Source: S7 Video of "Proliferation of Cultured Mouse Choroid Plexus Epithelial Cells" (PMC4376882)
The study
The authors use live imaging and EdU labelling to test whether external cues (scratch injury, and the growth factors IGF-1 and EGF) affect the cell cycle of choroid plexus epithelial cells from young mice, in monolayers and in whole-tissue explants.

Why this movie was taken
It is the no-growth-factor condition of the explant experiment; other explants received EGF alone or IGF-1 plus EGF. Whole choroid plexus from Fucci cell-cycle reporter mice was put on a floating membrane, treated with dispase overnight, washed and left to settle for 24 h before imaging. Nuclei report cell-cycle phase: red (mKO2) in G0/G1, green (mAG1) in S, G2 and M; both together look orange, in S phase. The explant may also contain stromal or endothelial cells, and the reporter does not distinguish cell types. Single panel, confocal fluorescence at 37°C, images every 15 or 20 min (which one is not stated). The printed clock runs from about 2 min to about 34 h 56 min. No scale given.

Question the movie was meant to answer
What cell-cycle states do cells in the intact tissue show over time without added growth factors, and do these change?

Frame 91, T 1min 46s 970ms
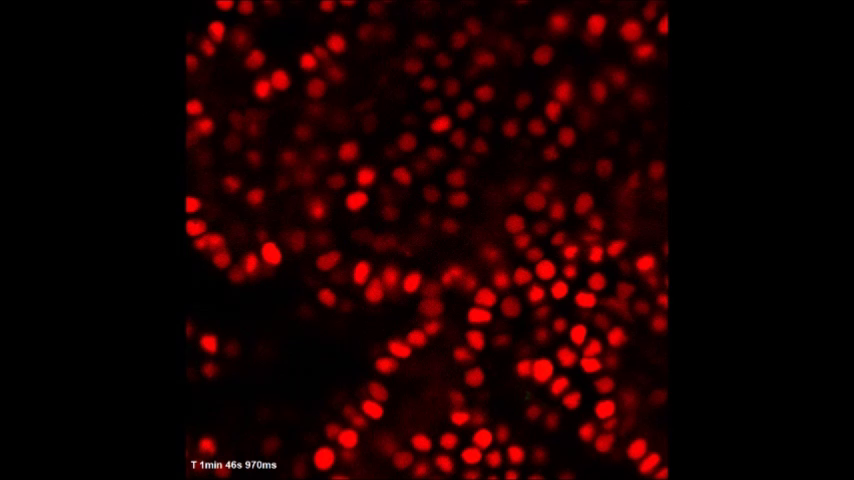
The choroid plexus is a folded sheet of secretory epithelium over a vascular stroma. Its single layer of cells, joined by tight junctions, makes cerebrospinal fluid and forms the blood-CSF barrier. In the animal this epithelium renews itself very slowly (under 0.1% of plexus cells labelled in adult rats, cited in PMC2964622), so most of its cells are expected to be out of cycle. Fucci reads this through two degraded proteins: the mKO2-tagged Cdt1 fragment builds up in G0/G1 and is destroyed once S phase is under way, whereas the mAG1-tagged geminin fragment persists from S to M and is removed by APC/C at mitotic exit. The experiment asks whether cells in near-intact tissue, loosened by dispase but given no growth factor, leave G0/G1 unprompted.

At the start, essentially every visible nucleus carries mKO2 and none shows clear mAG1, so the tissue is resting in G0/G1. In other Fucci cells mKO2 climbs several-fold higher in quiescence than in cycling G1 (PMC3774768), but without calibration here brightness cannot tell the two apart. Single-file rows of nuclei bordering dark spaces are probably epithelium cut edge-on along folds, and the mosaic patches are the sheet seen face-on, so the architecture seems to have survived dispase. Nuclei differ widely in mKO2 level, which may reflect time since entering G1, but depth in this folded tissue could equally dim them. Some may be stromal or endothelial.

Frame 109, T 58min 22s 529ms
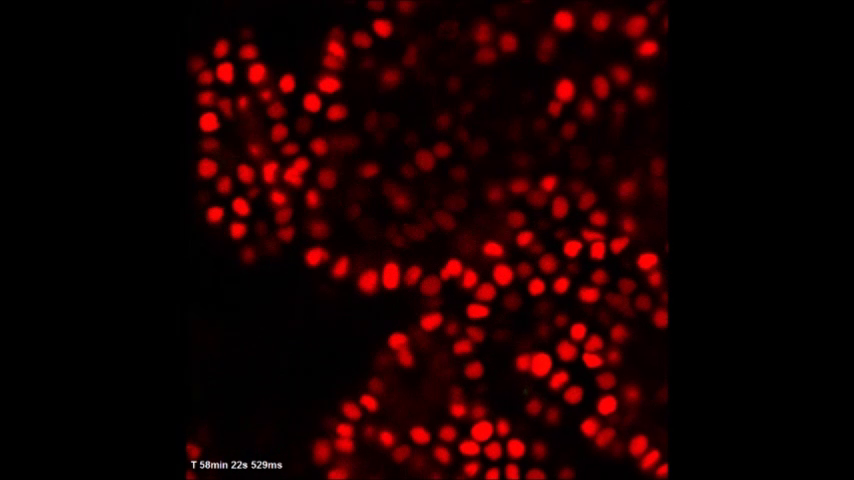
The cells stay in G0/G1 while the section through the folded tissue changes: over this hour no nucleus gains clear mAG1 and I see no division. Most of the change comes within the first half hour, when the frond and the central mosaic are replaced by a different set of mKO2-positive nuclei. Over the second half hour the frond's rounded outline sharpens as its nuclei brighten, nuclei in the central mosaic fade, and the few lying in the neighbouring dark space have mostly disappeared. The folds on the opposite side, by contrast, keep nearly the same nuclei in the same neighbour order.

The whole explant also shifts slightly one way and then back, by about half a nucleus each way. Where nuclei can still be matched, the frond moves with the rest, so the local event is a change of depth rather than clear sideways bending. The brighter frond is best explained by cells moving into the focal plane, not by new Cdt1-reporter build-up, because the nuclei brighten as a group. Likewise, the fading nuclei have probably left focus rather than entered S phase. Passive settling or tilting of dispase-loosened tissue on the membrane is the likeliest driver; contraction by epithelial or stromal cells is possible but nothing here reports it.

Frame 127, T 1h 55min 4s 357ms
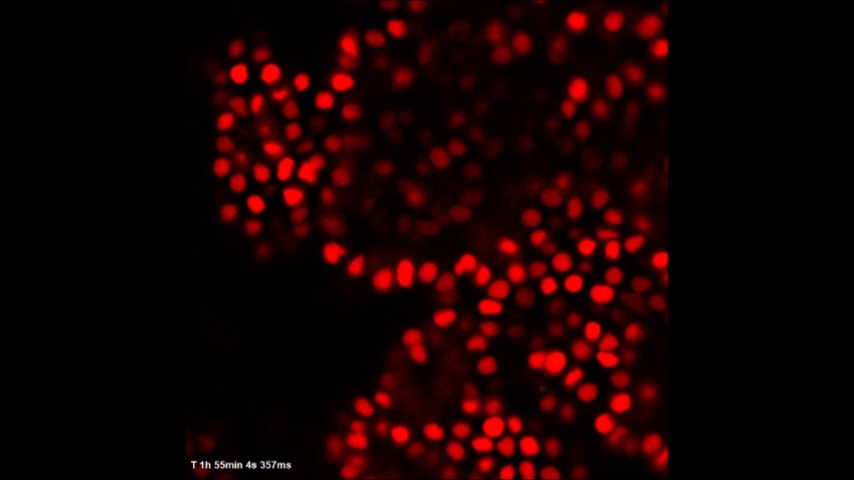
The cells remain in G0/G1 through almost two hours: nuclei keep their mKO2, none gains clear mAG1, and I see no division. A tiny, dim speck of mAG1-channel signal in one dark space is much smaller than a nucleus, was already present an hour ago and moves along with the tissue. It is probably debris or autofluorescence rather than a cell entering S phase.

The explant now moves almost as one piece. The frond and the opposite folds shift together, steadily and by nearly the same amount, with nuclei keeping their neighbours. This suggests sliding on the floating membrane or stage drift. The preserved neighbour order fits a cohesive epithelium, probably still held by its junctions.

A few nuclei at the frond's outer edge and atop the opposite folds dim while others nearby brighten. With no mAG1 replacing the lost mKO2, slight tilting through the focal plane explains this better than cell-cycle entry.

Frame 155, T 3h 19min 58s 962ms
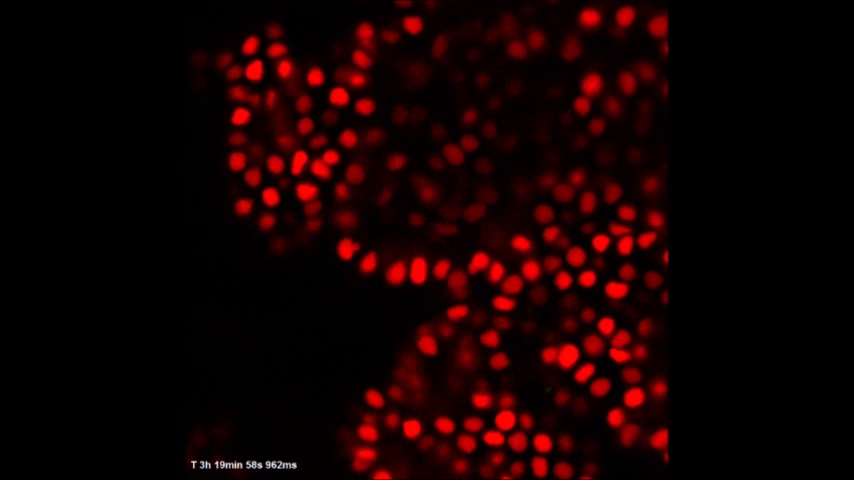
The cells are still resting in G0/G1 at 3 h 20 min: no nucleus gains clear mAG1, none turns double-positive, and I see no division. This is what a slowly renewing epithelium without added growth factor would be expected to show, but a few hours are too short to exclude later entry.

The explant keeps sliding almost as a unit, with neighbour order preserved. Within the frond, nuclei in the middle dim while those around its rim stay bright or brighten at the tip, leaving a ring around a dim core. The focal plane is probably now cutting through the frond, exposing its epithelial wall around stroma, rather than the core cells losing mKO2 by entering S phase. Beside the cleft, haze inside the lower fold likewise gathers into blurred nuclei, probably rising toward focus.

The mAG1-channel speck now lags its neighbours slightly, correcting my earlier view that it simply moves with the tissue. Loose debris fits best.

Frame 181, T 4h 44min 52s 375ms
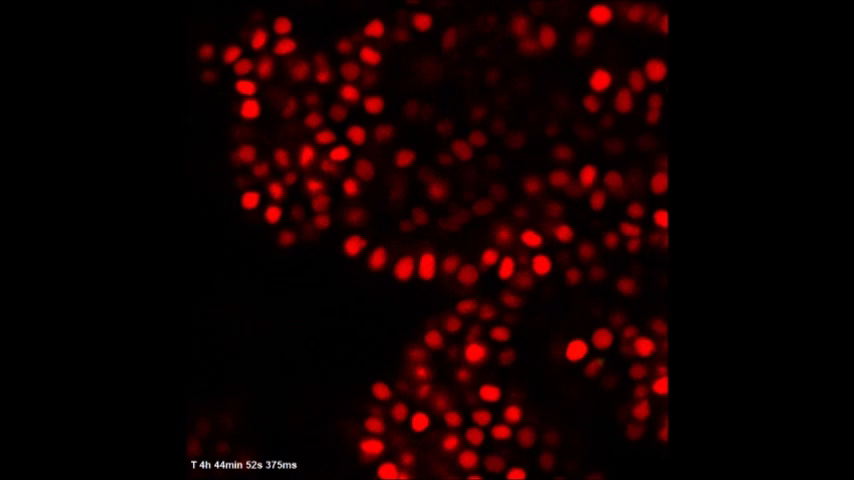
The cells stay in G0/G1 while the tissue around them keeps changing depth. No nucleus gains clear mAG1 or turns double-positive, and I see no division at 4 h 45 min. In the lower fold beside the cleft, the blurred haze has resolved into separate mKO2-positive nuclei, one of them bright, supporting my earlier reading that they were rising into focus.

Across the dark space from this fold, many nuclei dim or vanish together and the space looks wider, mostly in the last half hour. Group fading without mAG1 replacing mKO2 points to the sheet sloping out of the focal plane rather than S-phase entry or cell loss, although real separation of the folds could contribute. The frond's dim core now shows more nuclei, so that ring was a passing optical section.

An mAG1-channel speck now sits beside a fading nucleus, and the earlier site is empty. If this is the same particle, its jump fits loose debris; it is too small to be an S/G2/M nucleus.

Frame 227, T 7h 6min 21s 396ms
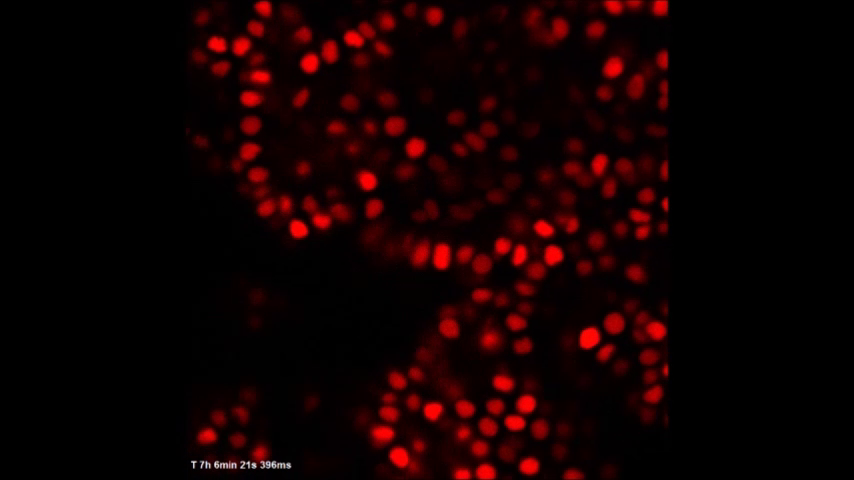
The cells stay in G0/G1 past seven hours: no nucleus gains clear mAG1 or turns double-positive, and I see no division. What changes is which level of the folded tissue is in focus, slowly until about 5 h 40 min and then faster.

The frond's face-on mosaic gives way to a single-file row of mKO2-positive nuclei around a darker core with scattered nuclei. This is probably the epithelial wall cut edge-on around stroma or an inner space. The ring I called passing has returned more clearly, so it reflects real frond architecture seen at certain depths.

In the lower fold, central nuclei fade while many surrounding ones persist. Its brightest nucleus dims and blurs, which fits sinking out of focus better than S-phase loss of mKO2, since no mAG1 follows. A separate cluster across the open space brightens together, so it is probably rising into focus. Because regions change in opposite directions, tilting or bending of the tissue, perhaps by settling, explains this better than bleaching or synchronous cycling.

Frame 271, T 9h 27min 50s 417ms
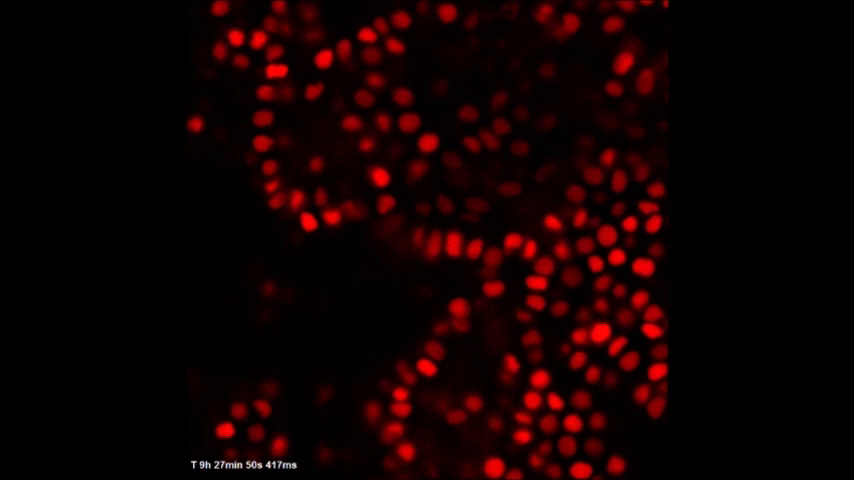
The cells remain in G0/G1 at nearly nine and a half hours, and a large group now back in focus is in the same state. Where nuclei had dimmed together hours ago, mKO2-positive nuclei fill in around the brightest one and its persisting neighbours, mostly between about 7 h 35 min and 8 h, then more gradually. This supports sloping out of focus and argues against cell loss or separation of the folds. None of the returning nuclei shows clear mAG1, so I see no sign that they entered S phase while hidden.

The lower fold loses its central nuclei as single-file rows sharpen along both sides, probably epithelium cut edge-on around stroma, as in the frond. The frond itself changes little, so local tilting or settling is likely, although a small refocus of uneven tissue could contribute to the fast step. A nucleus in the lower fold's wall now looks paired, but without mAG1 beforehand, overlap at different depths fits better than division.

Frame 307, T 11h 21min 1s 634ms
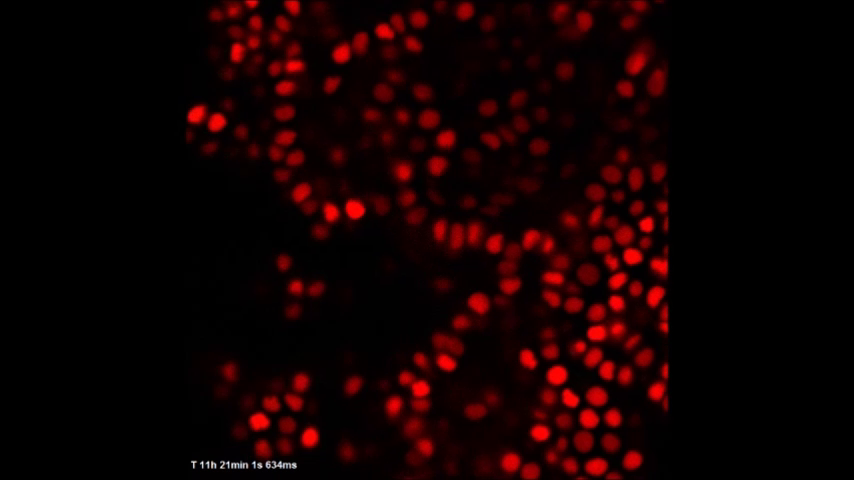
The cells remain in G0/G1 at 11 h 21 min: no nucleus gains clear mAG1 or turns double-positive, and I see no division. The explant slides with neighbour order preserved inside each fold but not as a unit: the separate cluster beyond the lower fold travels about twice as far as the dense mosaic, in the same direction, with the frond and lower fold between them. The folds are therefore closing up slightly, whether by contraction or by swinging and tilting. The movement brings more mKO2-positive nuclei into view beyond the frond's outer wall; these newly seen cells are also out of S/G2/M.

In the open space between frond and lower fold, a faint nucleus gradually becomes a small group of distinct mKO2-positive nuclei, while the separate cluster farther out gains members. Both are probably fold tips rising into focus, although loosely attached cells are possible.

In the dense mosaic, the brightest nucleus dims between about 10 h 24 min and 10 h 52 min as its immediate neighbour brightens. This paired exchange, without mAG1 appearing, fits a changing optical section better than loss of mKO2 on S-phase entry. It also supports the earlier caution that differences in mKO2 brightness partly reflect depth rather than time spent in G1.

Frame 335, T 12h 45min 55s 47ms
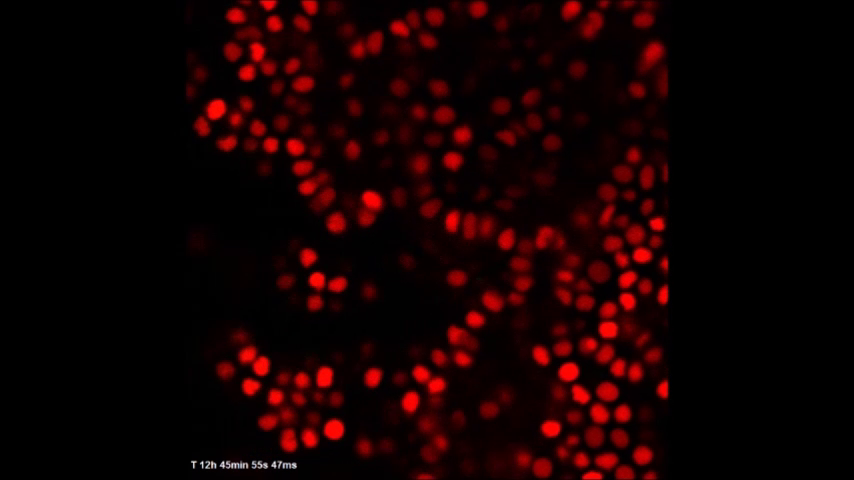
The cells remain in G0/G1 at 12 h 46 min, and every newly visible nucleus carries mKO2 without clear mAG1. I see no double-positive nucleus and no division.

The folds keep closing up: the separate cluster beyond the lower fold again travels about twice as far as the dense mosaic, in the same direction, with the frond and lower fold intermediate. The tissue is drawing slightly together along this axis, by less than one nuclear diameter over this interval. Cells may be contracting, or the outer folds may be swinging up, which would shorten their spacing in projection.

Rising folds fit well, because the small group in the open space brightens and gains faint neighbours, and the outer cluster gains a rim of bright nuclei. Most of this comes in two steps, before 11 h 49 min and after 12 h 18 min. In the last step a nucleus appears beside the frond tip's brightest one; with no preceding mAG1, it probably entered the section rather than arose by division.

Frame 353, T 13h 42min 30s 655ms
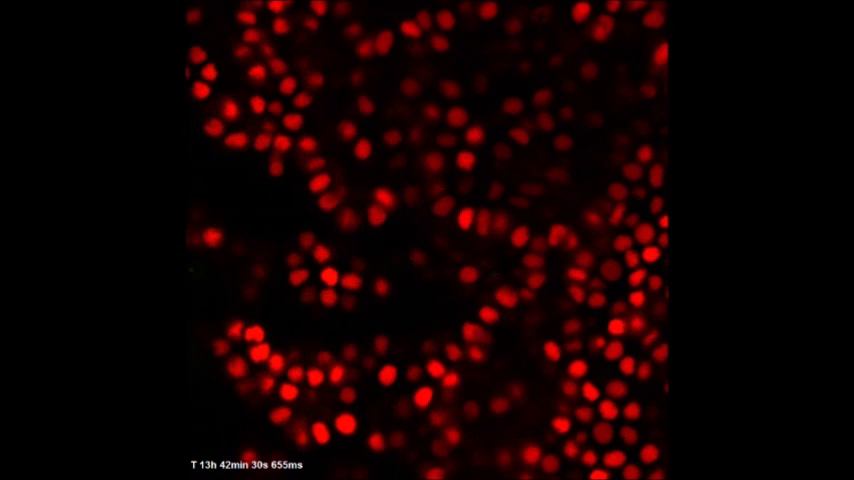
The cells remain in G0/G1 at 13 h 42 min: I see no nucleus with clear mAG1, no double-positive nucleus and no division. A tiny mAG1-channel speck near the tissue-free edge is far smaller than a nucleus, so debris or noise is likelier than S-phase entry.

The explant shifts mostly before 13 h 14 min, then slows. The outer cluster, small open-space group and frond now move together, only slightly farther than the dense mosaic, so the drawing-together of the past few hours has largely eased. That suggests an adjustment in folding lasting hours rather than continuous contraction.

Fold tips probably keep rising into focus. The open-space group gains faint mKO2-positive neighbours, a lone nucleus near the field edge brightens, and the outer cluster's rim sharpens as some interior nuclei fade, resembling epithelium around a core. Meanwhile, the frond tip's brightest nucleus and one in its wall dim without mAG1 following, so a shifting optical section explains this better than Cdt1-reporter loss in S phase.

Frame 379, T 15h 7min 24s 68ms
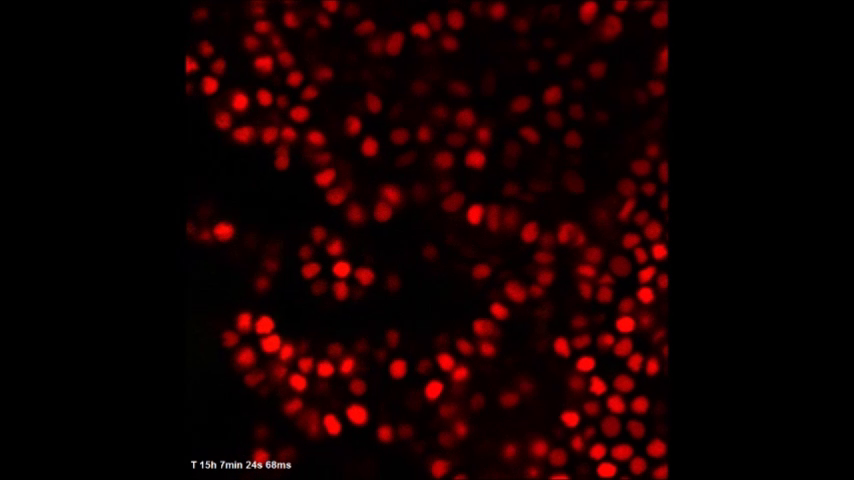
The cells remain in G0/G1 at 15 h 7 min: no nucleus gains clear mAG1 or turns double-positive, and I see no division.

Around 14 h 11 min many frond nuclei dim while the lower fold, open-space group and outer edge reveal extra mKO2-positive nuclei, and by 14 h 39 min most of this reverses. Such a rapid, reversible change across separate folds fits a brief focus excursion better than cycling or tissue remodelling. It weakens my earlier readings of fold tips rising in steps, since some fast steps may have been focus shifts. The newly revealed deeper or shallower cells are also in G0/G1.

Slow sliding continues with neighbour order preserved, the outer cluster moving slightly farther than the dense mosaic. In that mosaic, two large, sharply outlined nuclei stay dim among bright neighbours, so depth alone probably does not explain their low mKO2. More recent entry into G1, different reporter expression or another cell type are possible. Without mAG1, S-phase entry is not supported.

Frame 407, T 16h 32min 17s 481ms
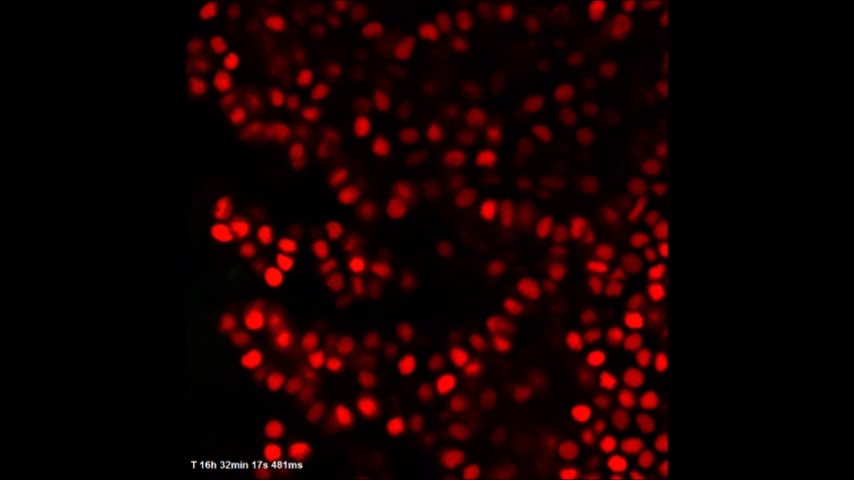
Nearly all cells remain in G0/G1 at 16 h 32 min and I see no division, but one nucleus begins to differ. On the cleft side of the frond's wall, the upper nucleus of a close pair still carries mKO2 while its mAG1-channel signal rises to two to three times what other nuclei of similar mKO2 show. It is too weak to score as double-positive, but an early S-phase cell would look like this, so it is worth following. Separately, a faint veil of mAG1-channel signal borders the outer folds, with a denser patch of about nuclear size beside the edge group. It lacks mKO2 and nuclear outlines, so autofluorescent material or out-of-focus signal is likelier than cycling cells.

Near the field edge, the formerly lone nucleus gains bright neighbours, and a faint row resolves into sharp mKO2-positive nuclei. Most of this happens before 15 h 36 min, then builds and persists. Unlike the brief focus excursion, it lasts, so a fold tip has probably risen into the optical section. This group and the open-space group also move farther than the dense mosaic, which supports local bending.

In the outer cluster, two tip nuclei dim while others sharpen around darker cores, and part of the frond's wall blurs. With no mAG1 following in these cells, a changing section through folded epithelium explains this better than S-phase entry.

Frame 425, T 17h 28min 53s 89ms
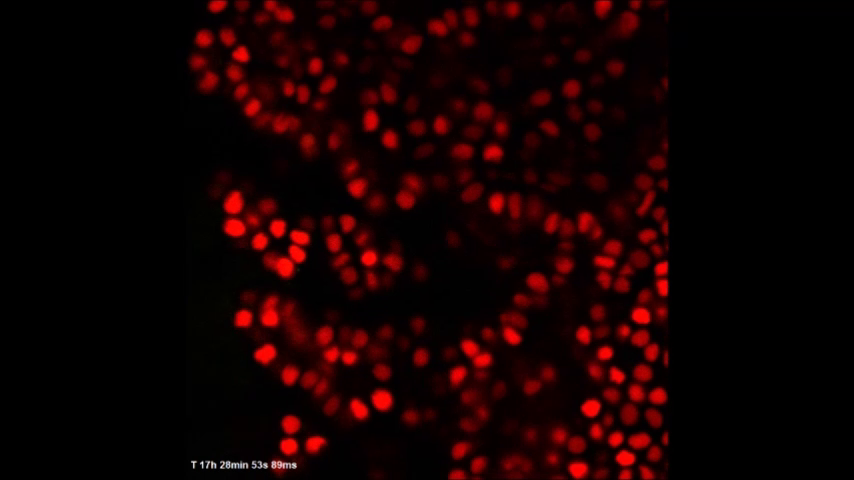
Most cells remain in G0/G1 at 17 h 29 min and I see no division, but the nucleus on the cleft side of the frond's wall strengthens as a candidate. Its mAG1-channel signal is now about three times that of other nuclei of similar brightness, fills a nucleus-sized area and coexists with mKO2, as expected at the start of S phase. It is still very weak, so an autofluorescent or dying cell, or an epiplexus macrophage of the kind that sits on the plexus's ventricular surface (PMC7758622), remains possible.

The diffuse mAG1-channel patch beside the edge group merges into a widening veil along the outer folds. It has no nuclear outlines, which favours autofluorescent material at the explant's margin over S/G2/M cells. A new speck there is far smaller than a nucleus.

The folded tissue keeps changing its optical section. In the outer cluster, an interior nucleus holds its mKO2 signal to about 17 h, then dissolves into haze as a tip nucleus brightens. Two lower-fold nuclei dim earlier, while mKO2-positive nuclei emerge in the dark area between that fold and the dense mosaic. These opposite, local changes without mAG1 fit cells tilting through focus, not entering S phase. The outer cluster, edge and open-space groups again move farther than the frond and dense mosaic, so local bending probably continues as the explant slides.

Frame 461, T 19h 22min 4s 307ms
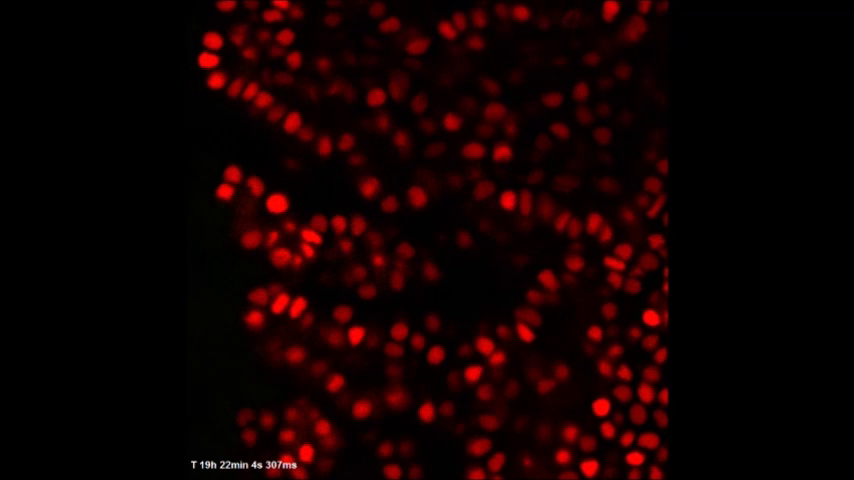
One nucleus now looks weakly double-positive, while the others that fade or newly appear show no clear mAG1; I see no division. The cell on the cleft side of the frond's wall reaches about four times the usual mAG1-channel level at 17 h 57 min, still with mKO2, then both signals fade and it is not identifiable at 18 h 54 min or 19 h 22 min. Because mKO2 dims with mAG1, it has probably left focus rather than completed a phase. Early S phase is a fair reading, but not proven.

The outer folds change optical section, mostly after 18 h 25 min, while the dense mosaic keeps its nuclei and neighbour order. At the field edge, a trio of bright nuclei gives way to a larger ring-like group of dimmer mKO2-positive nuclei, supporting a fold tip tilting through focus. Next to it, the fold's outer wall blurs as two elongated nuclei sharpen side by side out of haze. They are probably neighbours rather than daughters, since no mAG1 preceded them. Another outer fold resolves into a single-file row, probably epithelium cut edge-on.

Sideways, the explant slides almost as a unit, so the uneven sliding seen last time has eased while tilting continues. One compact bright nucleus dims and looks smaller; leaving focus is likeliest, though cell death remains open. The faint mAG1-channel veil keeps widening along the outer margin.

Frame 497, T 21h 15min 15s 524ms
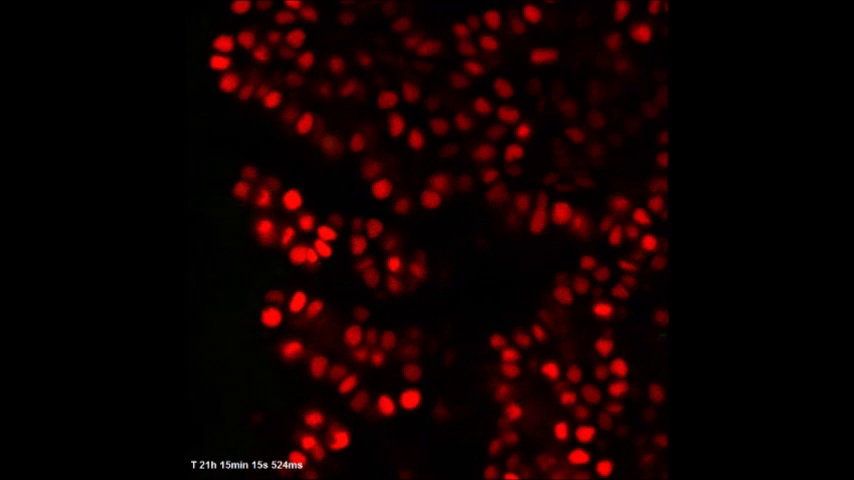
The weakly double-positive nucleus returns beside the frond's wall, while every other visible nucleus keeps the G0/G1 pattern and I see no division. From 20 h 19 min a nucleus in the same place relative to the wall again shows mAG1-channel signal, about four times the usual level by 20 h 47 min, alongside weak mKO2. It is probably the same cell back in focus. Its mAG1 is no stronger than about three hours earlier, whereas a cell progressing through S phase should accumulate more, so stalled or slow entry, partial focus, autofluorescence and a non-epithelial surface cell all stay open.

The fold architecture in section also changes. mKO2-positive nuclei between an outer fold and the dense mosaic dim together, mostly before 20 h 19 min, then more slowly. Meanwhile the fold resolves into a closed loop of nuclei, with a blurred one sharpening brightly at its tip. This is probably epithelium cut around a stromal core as the bridging tissue slopes out of focus.

The dense mosaic, stable last time, now loses many nuclei near the field edge and gains a single-file border, so it is tilting too. Of the two elongated neighbours noted earlier, one dims while the other stays bright, supporting different depths rather than daughters.

A long, narrow nucleus appears late in the wall across the cleft. It could be a stromal or endothelial cell, a compressed epithelial nucleus or two overlapping ones.

